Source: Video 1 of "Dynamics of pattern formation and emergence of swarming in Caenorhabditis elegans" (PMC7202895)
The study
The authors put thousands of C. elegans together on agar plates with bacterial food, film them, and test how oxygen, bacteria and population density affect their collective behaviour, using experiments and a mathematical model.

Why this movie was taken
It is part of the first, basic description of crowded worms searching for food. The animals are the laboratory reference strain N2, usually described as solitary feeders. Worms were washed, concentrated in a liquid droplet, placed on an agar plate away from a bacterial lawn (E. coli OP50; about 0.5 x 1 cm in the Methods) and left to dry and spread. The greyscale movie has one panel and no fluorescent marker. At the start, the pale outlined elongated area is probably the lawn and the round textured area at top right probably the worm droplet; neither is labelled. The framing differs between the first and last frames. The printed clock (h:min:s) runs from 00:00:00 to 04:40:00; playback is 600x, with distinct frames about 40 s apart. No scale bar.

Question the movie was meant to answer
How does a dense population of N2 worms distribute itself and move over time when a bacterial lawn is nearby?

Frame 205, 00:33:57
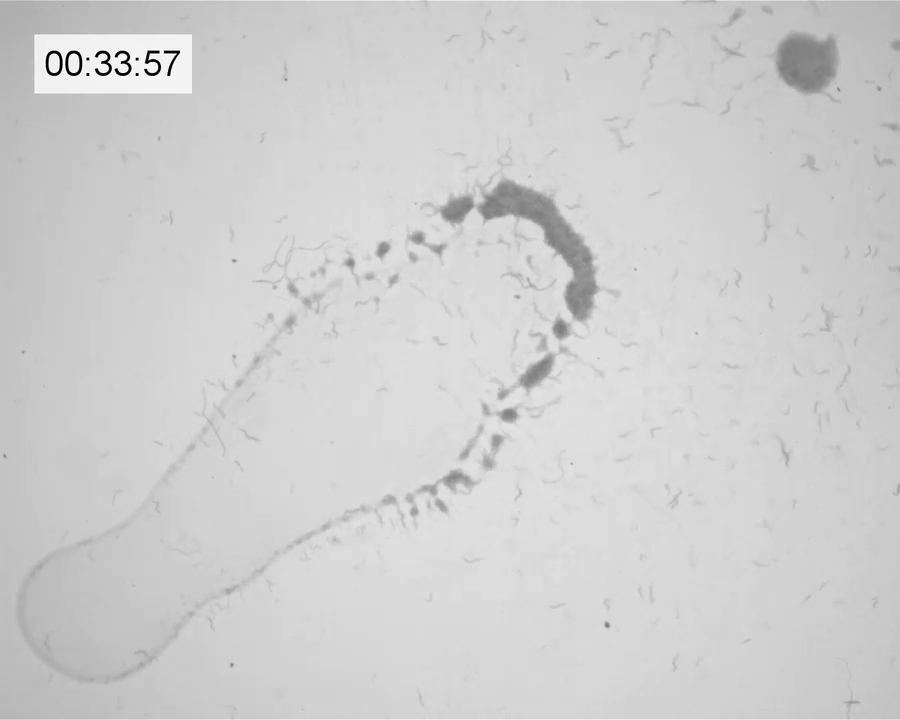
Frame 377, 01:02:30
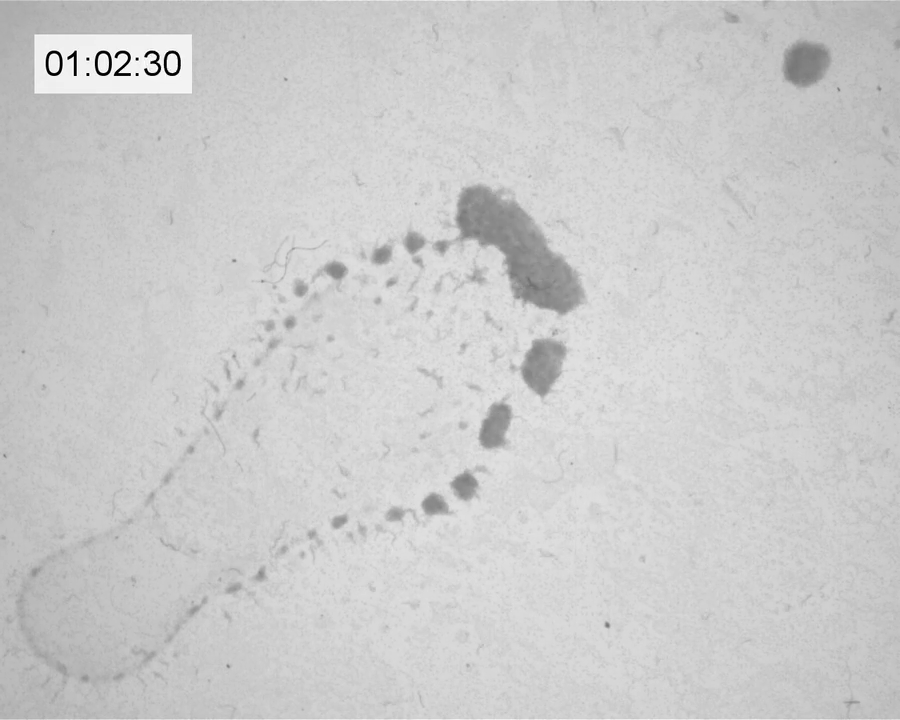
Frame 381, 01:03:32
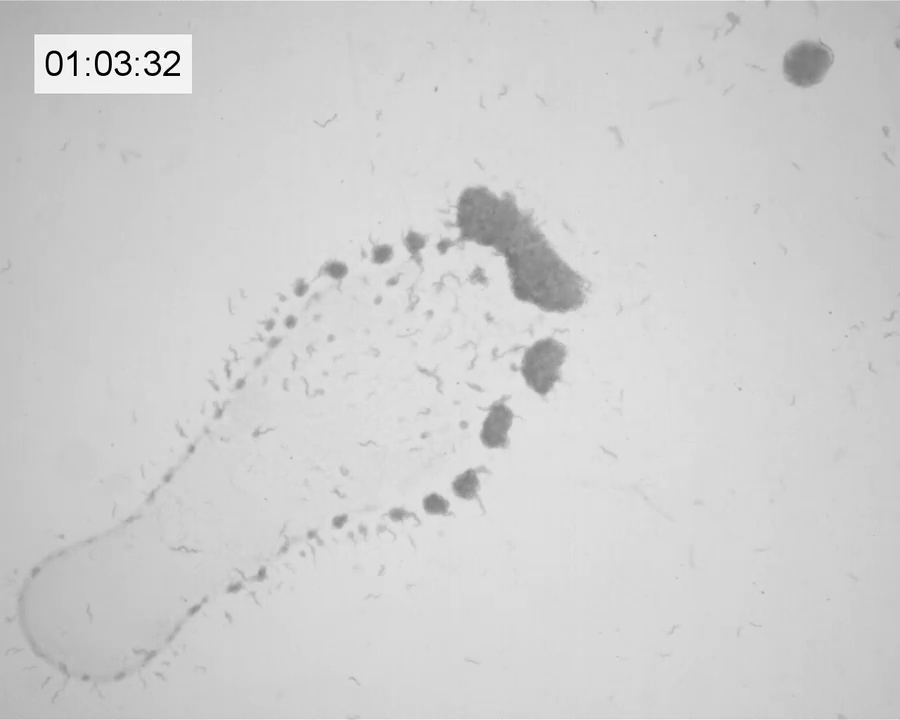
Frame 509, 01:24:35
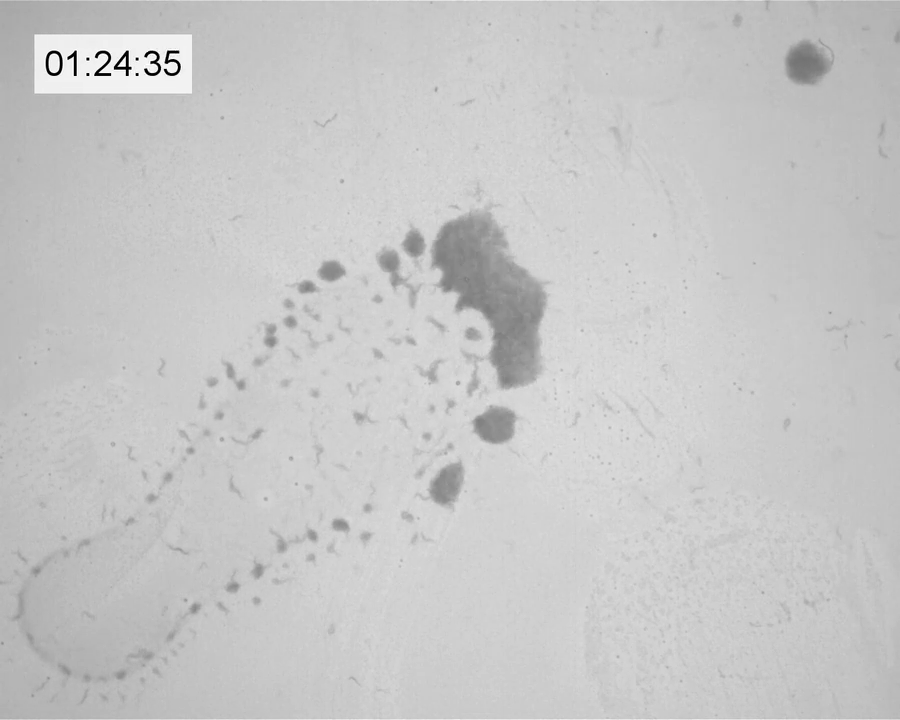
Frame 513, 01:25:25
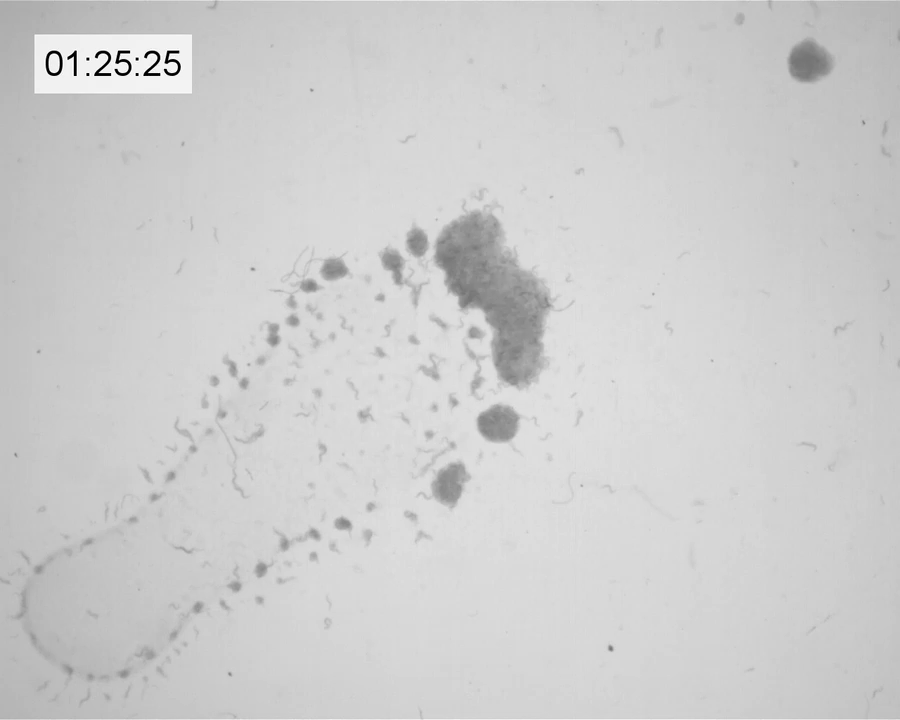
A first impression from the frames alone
Dense N2, nominally solitary feeders, form one cohesive mass that sweeps the lawn end to end. Seen: border knots fuse into a crescent, then a bar. From about one hour the bar drifts across the lawn, takes in flank clusters and loose worms, and leaves only scattered animals behind. Known: N2 carries high-activity NPR-1 and is usually described as feeding alone, so a coordinated travelling front is unexpected from the background. Inference: crowding supplies a cohesion that NPR-1 activity does not suppress, and the slow drift comes from biased dwelling and turning, not joint marching. One plate cannot show that density is the switch.

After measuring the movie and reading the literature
Crowded lab worms sweep food as one mass
When thousands of normally solitary laboratory worms reach a bacterial lawn together, they clump at its edge, fuse into one mass and move slowly across the food, which is the headline result of the source paper and not a new finding.

Not testable first: whether density is the switch for the sweep, and whether worms march or exchange. No movie varies N2 number on this kind of lawn, and no worm is marked. My one test of internal activity came out empty.

What is seen is solid, on one plate. Worms stop at the near end of the lawn, form knots that fuse into a crescent and then a bar, and the bar crosses the lawn. The largest cluster grows from 5.2 mm2 at 35 min to 18.6 mm2 at 210 min, when it holds all the clustered area. Fusion is not steady: new knots keep appearing along the far rim, so cluster number rises until about 127 min before it collapses to one. With stage jumps removed the centre travels 17.2 mm between 32 and 224 min, speeding up from 0.15 to about 2.6 um/s with a dip at 150 min. Rear and front edges both advance at every threshold tried. The old droplet and the far-end ring stay within about half a millimetre, so agar, liquid and stage do not carry the mass.

The sweep recurs in the 1 other open-lawn N2 movie on OP50 and the 1 npr-1 movie. There the rear is dark and the front bright with GFP bacteria in all 20 sampled frames, and the mass breaks up once bacteria are gone; recentring prevents a travel measurement. In the 1 PA14 movie dense N2 gather at the rim without a travelling mass.

The interpretation is partly supported, mostly by the authors' data: N2 patterns appear only at higher density (Fig. 2e), single worms crawl far faster than the mass (Fig. 2b), and PIV shows faster animals at the rear. Slow drift by biased exchange remains inference.

None of it is new. The source paper opens its Results with this behaviour and contrasts it with solitary N2, prints mirrored frames of this movie as Fig. 1a,b, repeats N2 ten times, and plots what is probably this swarm's speed, with matching features but values about 1.4 times lower than mine. The nearest other paper I opened, Ding et al. (PMC6522220), describes food-driven swarming in npr-1; its 40 N2 worms did not swarm, though it notes that N2 can. The loose end, about 50 min and 5.9 mm as one body around and past the lawn end, lies within the paper's own plot. Low interest.

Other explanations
1. Passive carriage by agar, liquid or stage: 2%. Test: fixed marks. Came out against it (droplet and far ring).
2. Sequential settling of independent feeders, with no cohesion: 10%. Needs marked worms; not runnable. For: turnover is unresolved and worms are lost behind. Against: rear and front advance together and one compact body persists.
3. Handling, starvation or plate age, not density: 10% as main cause, plausible contributor. Needs N2 number titrated on identical lawns; not runnable, since the low-density movie uses another assay. For: repeated washing and 6-day plates; Ding et al. say N2 can swarm when food is almost gone. Against handling alone: dense N2 on PA14 made no travelling mass in 1 of 1 movie, though food also differs there.
4. Capillary attraction alone: 5%. Against: directional travel, and dispersal when food is gone.
Judged probabilities; they overlap.

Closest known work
PMC7202895 (source; opened): same movie, same claim, plus mechanism, strains, pattern density series and model. Left as new: nothing.
PMC6522220 (Ding et al. 2019; opened by search terms), nearest other paper: 40 npr-1 worms form coherent clusters that sweep a lawn, start with local food depletion and disperse when food is gone. Same kind of moving mass; differs in strain and number. 40 N2 did not swarm there, but it says N2 can swarm when food is almost gone (citing Hodgkin and Barnes 1991) or on P. fluorescens.
PMC6224195, PMC3937155, PMC3527333 (not opened; abstracts only): npr-1 and social versus solitary feeding; no moving mass in the abstracts.

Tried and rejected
1. Front-versus-rear activity: 2-min image correlation first looked higher at the front (0.54 vs 0.36), which would match the PIV. With the rim eroded by 14 px it fell to -0.03 to 0.09 in every third, and front exceeded rear in only 33%, 57% and 33% of pairs in hours 1-2, 2-3, 3-4. The difference came from the rim; about 40 s sampling cannot resolve worms inside. Inconclusive, not used.
2. A dark speck as a fixed mark: the search locked onto different objects; replaced by droplet and far ring.
3. Net front travel in Video 2 and Fig 1-video 1: blocked by recentring of the field.
4. Videos 5 and 6 as density controls for the sweep: wrong assay.

